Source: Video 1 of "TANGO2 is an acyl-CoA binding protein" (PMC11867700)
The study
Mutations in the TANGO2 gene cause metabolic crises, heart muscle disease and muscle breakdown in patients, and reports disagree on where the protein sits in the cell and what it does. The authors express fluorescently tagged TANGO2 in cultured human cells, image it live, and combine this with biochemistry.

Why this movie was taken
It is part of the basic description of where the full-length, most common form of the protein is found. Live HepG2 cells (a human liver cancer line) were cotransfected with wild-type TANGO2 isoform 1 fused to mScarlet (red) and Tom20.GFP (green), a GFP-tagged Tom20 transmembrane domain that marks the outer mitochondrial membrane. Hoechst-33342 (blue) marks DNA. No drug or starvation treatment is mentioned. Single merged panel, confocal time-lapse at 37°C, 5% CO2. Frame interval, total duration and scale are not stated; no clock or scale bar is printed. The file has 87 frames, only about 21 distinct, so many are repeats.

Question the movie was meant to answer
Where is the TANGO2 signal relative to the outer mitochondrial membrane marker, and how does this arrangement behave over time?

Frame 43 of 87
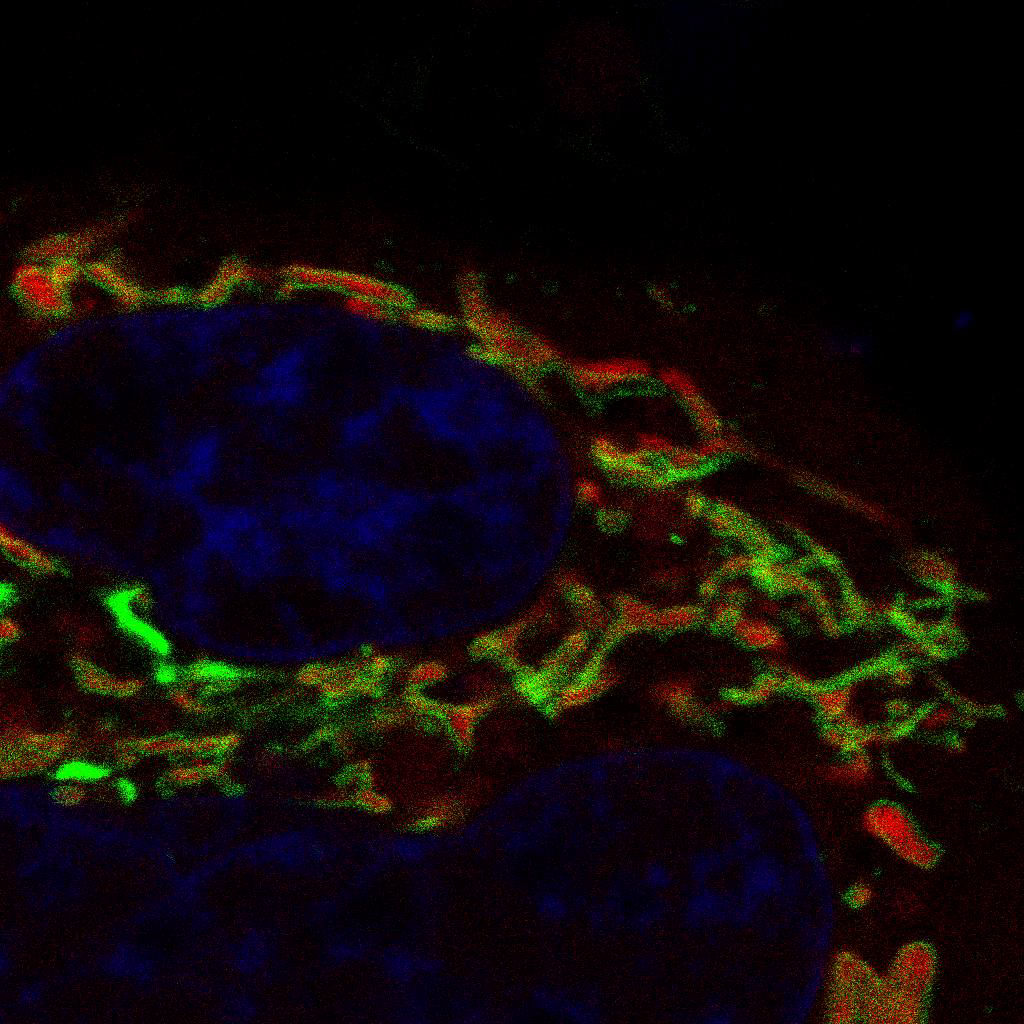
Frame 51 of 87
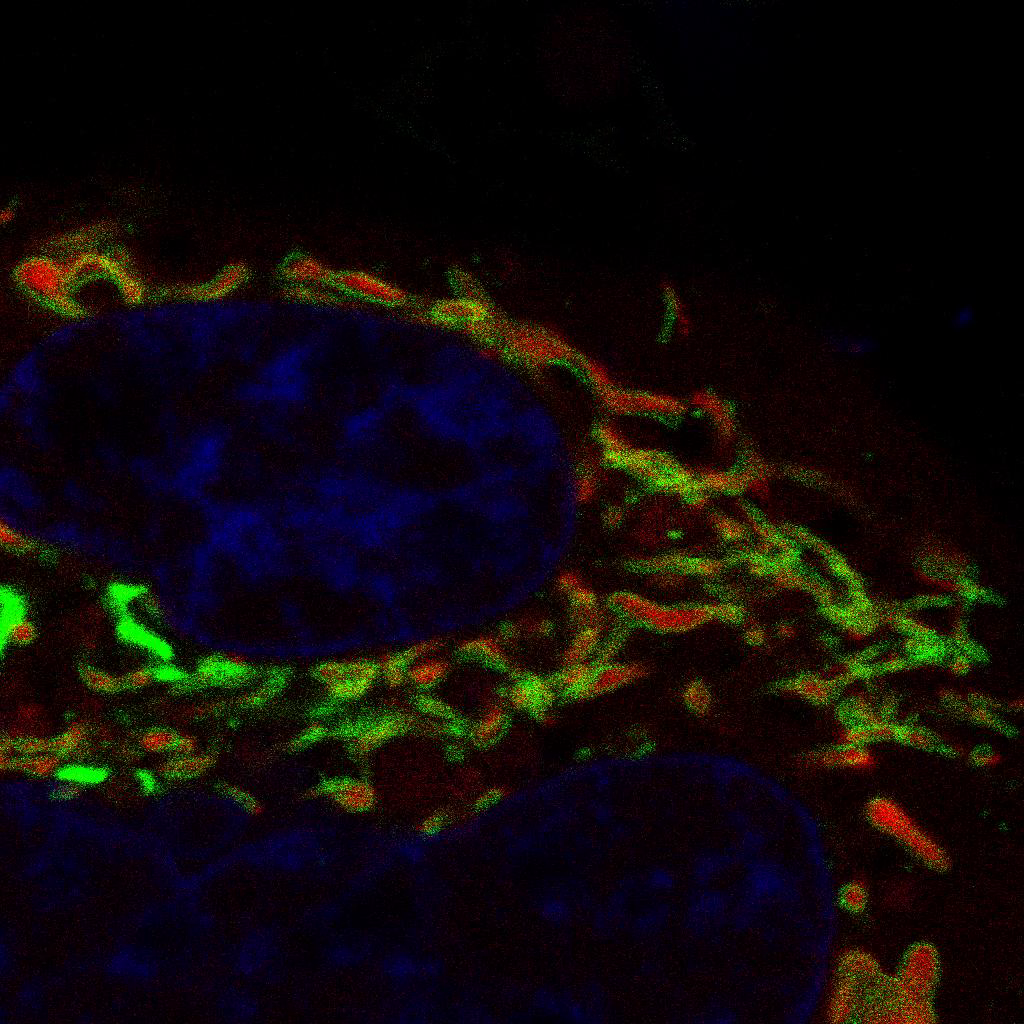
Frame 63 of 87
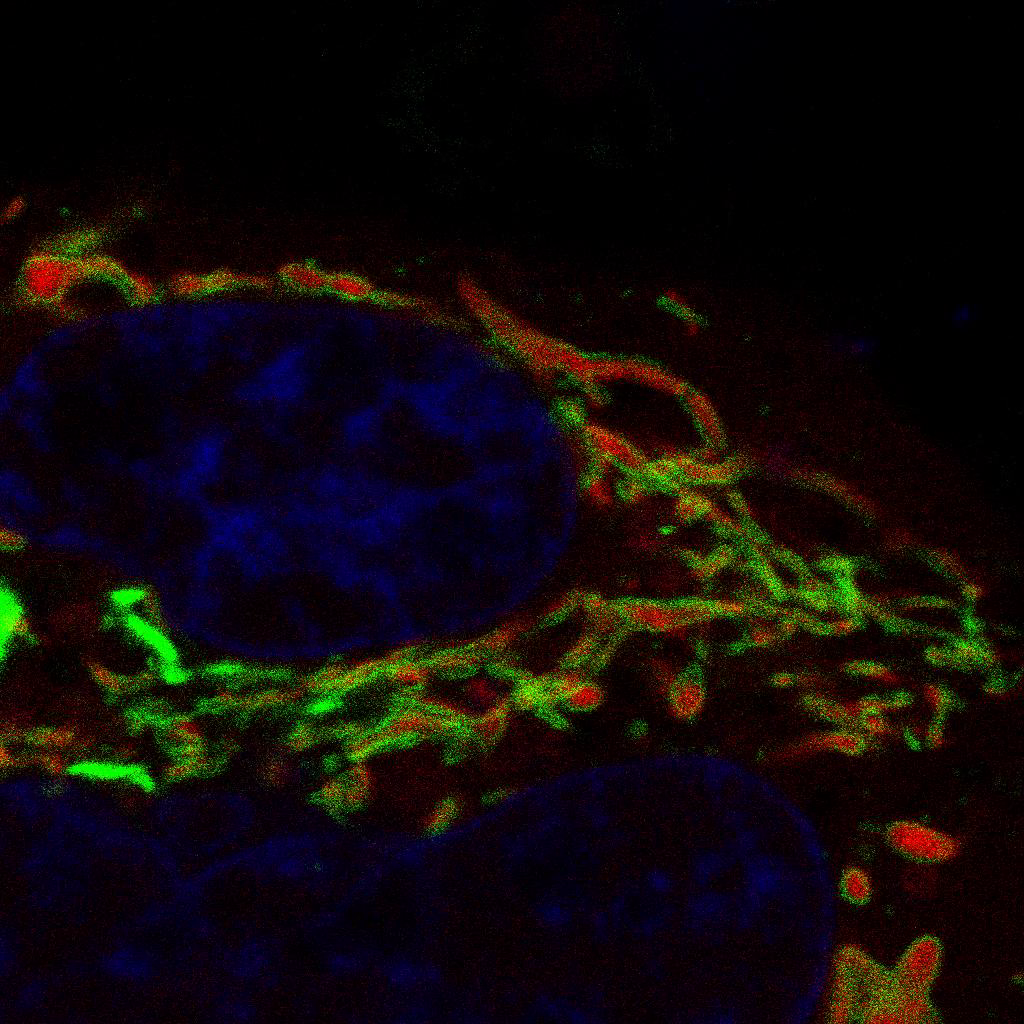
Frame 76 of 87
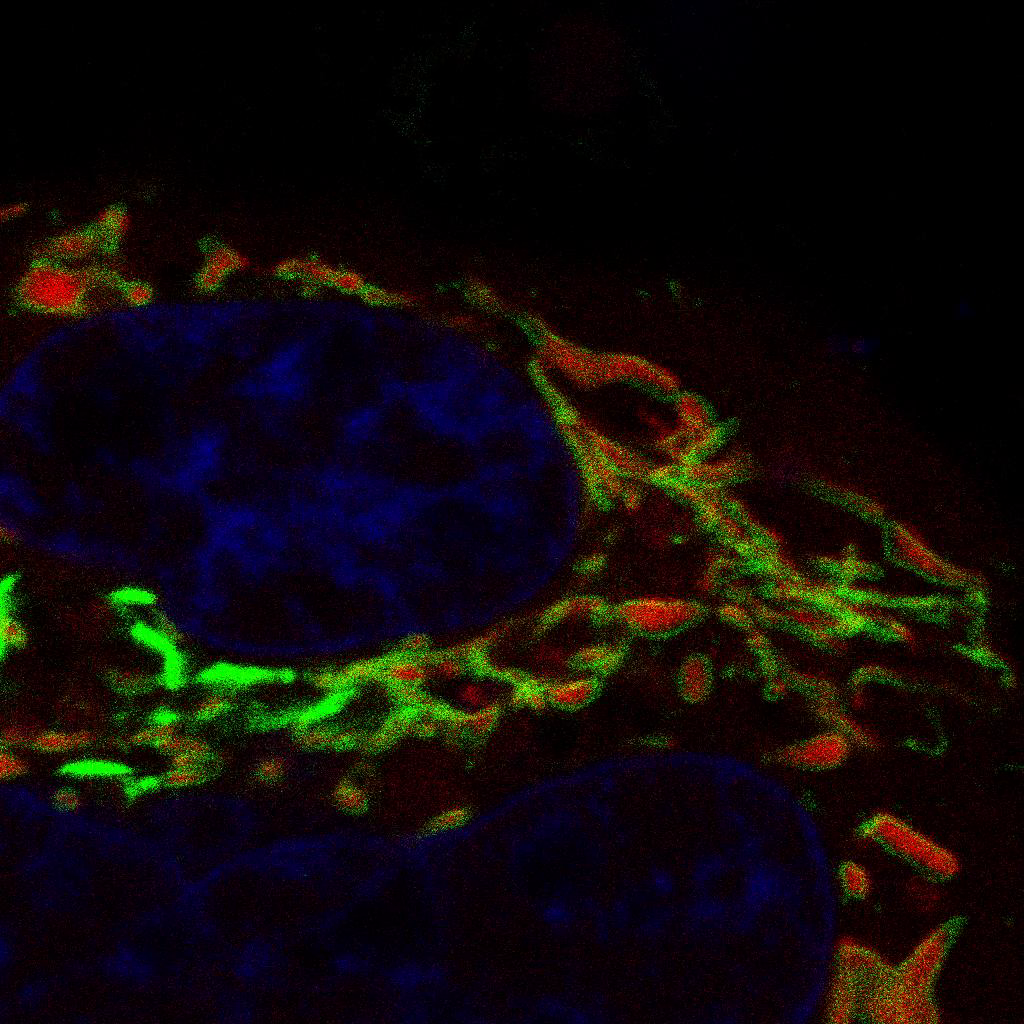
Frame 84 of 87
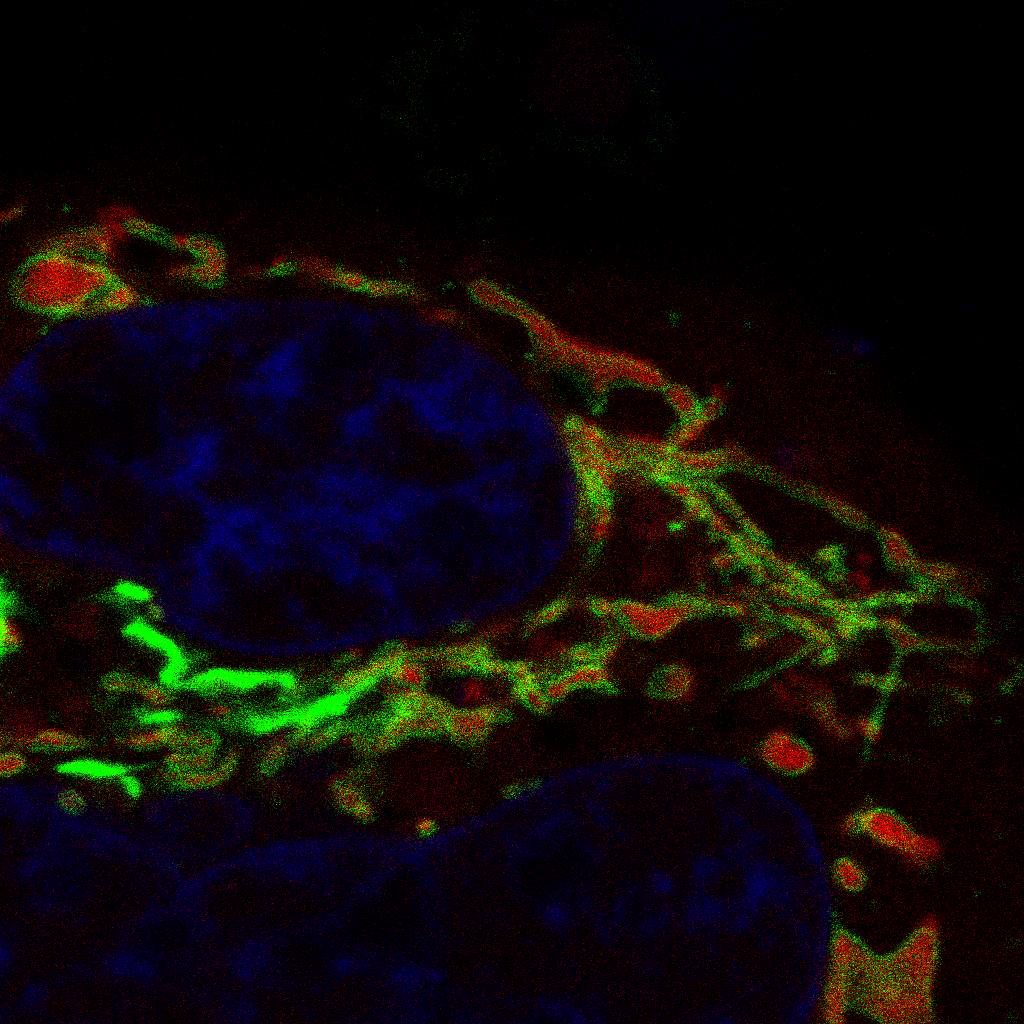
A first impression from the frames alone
Intense Tom20 membrane expands into long segments with almost no TANGO2 core. Seen: the old clumps are present from frame 1. From about 63-69 new intense Tom20 segments appear beside them, and by 81-84 they form long bands touching an old clump. TANGO2 stays near background in them, while adjacent mitochondria keep TANGO2 cores. Established: outer-membrane proteins at high dose can remodel or cluster membranes, and matrix import needs an intact inner-membrane potential. Inference: these could be outer-membrane-rich structures without matrix, or mitochondria that have lost or never imported TANGO2. Tom20 brightens without a matching TANGO2 rise, so simple refocusing of ordinary mitochondria does not explain it well. Abnormal membranes moving into focus still could.

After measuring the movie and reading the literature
Bright Tom20-only membrane spreads; growth versus refocusing unresolved
In one living liver-cancer cell (1 cell, 1 movie), two ribbons very rich in an overexpressed mitochondrial surface marker, with almost no TANGO2 inside, cover more of the imaged slice over time, but one of the two was already there early and flickers, so the spread may partly be membrane moving into focus.

The movie shows mitochondria as Tom20 outlines around TANGO2 cores. Among them lie intense Tom20 clumps with little TANGO2. The first reader said such material spreads late in the movie.

What could not be tested comes first. There is one focal plane, one cell, and no inner-membrane marker, ER marker or z-stack, so growth, identity and cause are not shown.

The spread in the plane is confirmed: 2 ribbons in 1 cell. Of 87 frames 21 are distinct. Between the nuclei, intense Tom20 area goes from 2338-3718 pixels up to frame 59 to about 6600-6700 at frames 80-84, with no rise elsewhere. Local Tom20 signal rises 37% while the rest of the image falls 9%. TANGO2 ends at 15-22 units: background in the lower band, a few units above it in the upper. Ordinary mitochondria hold 62-67 and do not bleach. Clipping does not hide it: strong red can be recorded with near-saturated green, and the separate TANGO2 panel of Fig. 1b is weak at a comparable clump. Still, 3 of 9 intense objects at frame 84 do carry TANGO2.

One correction matters. The upper band is not new at 63-69. A patch sits there from the first images, is bright at 30, 38 and 55, and fades at 59-63 before filling in. Steady growth does not predict this; an object moving through the optical section does. The lower band differs: it starts as a spot at 63 and lengthens both ways to 84. That fits growth, sliding, or a tilted ribbon rising into the plane. Nuclear texture shows slow change but no focus jump; a rise of haze beforehand is confounded by a crossing mitochondrion. The evidence is split, one band each way.

Identity is inferred: excess anchor from transient transfection, packed into outer-membrane-derived or stacked ER membrane. Mitochondria that lost TANGO2 are less likely, since green is about three times that of neighbours and no conversion was followed.

The paper does not discuss it in the passages read, yet Fig. 1b shows one such clump, apparently in the same field. Videos 2 and 3 lack the marker.

The nearest opened work is on yeast mitochondrial-derived compartments, which enrich outer-membrane proteins, exclude an inner-membrane marker, elongate from foci and form on overexpression. Overexpressed proteins also stack the ER. Left as new are ribbons in one human cell; the search was limited and one key paper was unavailable.

Verdict: a real pattern, most likely an overexpression structure of a known kind, growth unproven.

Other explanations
1. Pre-existing Tom20-rich membrane moving into focus, without growth (about 0.45 as the main cause of the spread; this is about motion and is compatible with the membrane identities below). For: band 1 flicker, slow nuclear change. Against: band 2 lengthens from a spot, only local. 
Identity rivals: 
2. Outer-membrane-derived multilamellar domain, MDC-like (about 0.3). For: outer marker enriched, interior protein excluded; yeast MDCs start as foci that elongate. Against: those mature into spheres of about 0.7 micrometre; these are ribbons of roughly 3-4 micrometres (inferred from the Fig. 1b bar if the field is the same). 
3. Stacked ER (OSER-type) or other aggregate of excess anchor (about 0.35). For: perinuclear flat ribbons, overexpressed membrane GFP. Against: no nuclear-envelope ring of Tom20 is seen; no ER marker. 
4. Mitochondria that lost or never imported TANGO2, or tightly packed mitochondria (about 0.2). For: red at band 1 fell as green rose in the same place. Against: green about 3 times that of neighbours, no hollow outline; no single mitochondrion was followed through conversion. 
5. Other structure (remaining, about 0.15), for example autolysosomal sorting of excess Tom20. 
6. Saturation or codec hiding TANGO2 (below 0.05): bright red coexists with green >=240; Fig. 1b's separate TANGO2 panel is weak at the clump. 
7. Bleaching of red (below 0.03): ordinary mitochondria keep 62-67.

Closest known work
Nearest opened: PMC13278180 (passages), yeast MDCs: multilamellar outer-membrane domains, Tom70-GFP rich, excluding Tim50, beginning as foci that elongate, also caused by overexpressed outer-membrane proteins. Same: outer marker enriched, interior marker absent, possible growth from a focus. Differs: yeast, defined triggers, spheres about 0.7 micrometre, many cells. Left as new: ribbons in 1 human cell with TANGO2 as interior marker, growth unproven. 
PMC2737311 (passages): overexpressed ER membrane proteins form stacked smooth ER; whether tag dimerisation drives it is disputed. Same kind of overexpression stack, no mitochondrial anchor. 
PMC9707766 (passages): overexpressed mCherry-TOM20-N goes partly to autolysosomes with ATP13A2; other compartment and trigger. 
PMC5428351 (passages): outer-membrane clusters of 100-180 nm, far smaller. 
PMC10042531 (passages): TANGO2-Tom20 FRET; no ribbons in passages read. 
PMC6471090 (abstract opening only): GFP dimerisation worse on membranes and at high expression. 
PMC11320589 (tried, not available).

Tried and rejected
Repeated frames removed (21 distinct of 87). Saturation hiding red: rejected. Red bleaching: rejected. Whole-field gain change: rejected, the rise is local. Sudden refocus: not seen in nuclear texture; slow or local z movement NOT rejected. Transfer from old clumps alone: the diagonal clump window fell from 1190 to 820 px while the lower clump window rose from 313 to 744, and total local signal rose, so not a simple in-plane redistribution; clipping limits this budget. Peak-versus-width focus test: uninformative. Haze test: weak and confounded by a crossing mitochondrion. Other movies lack the marker.

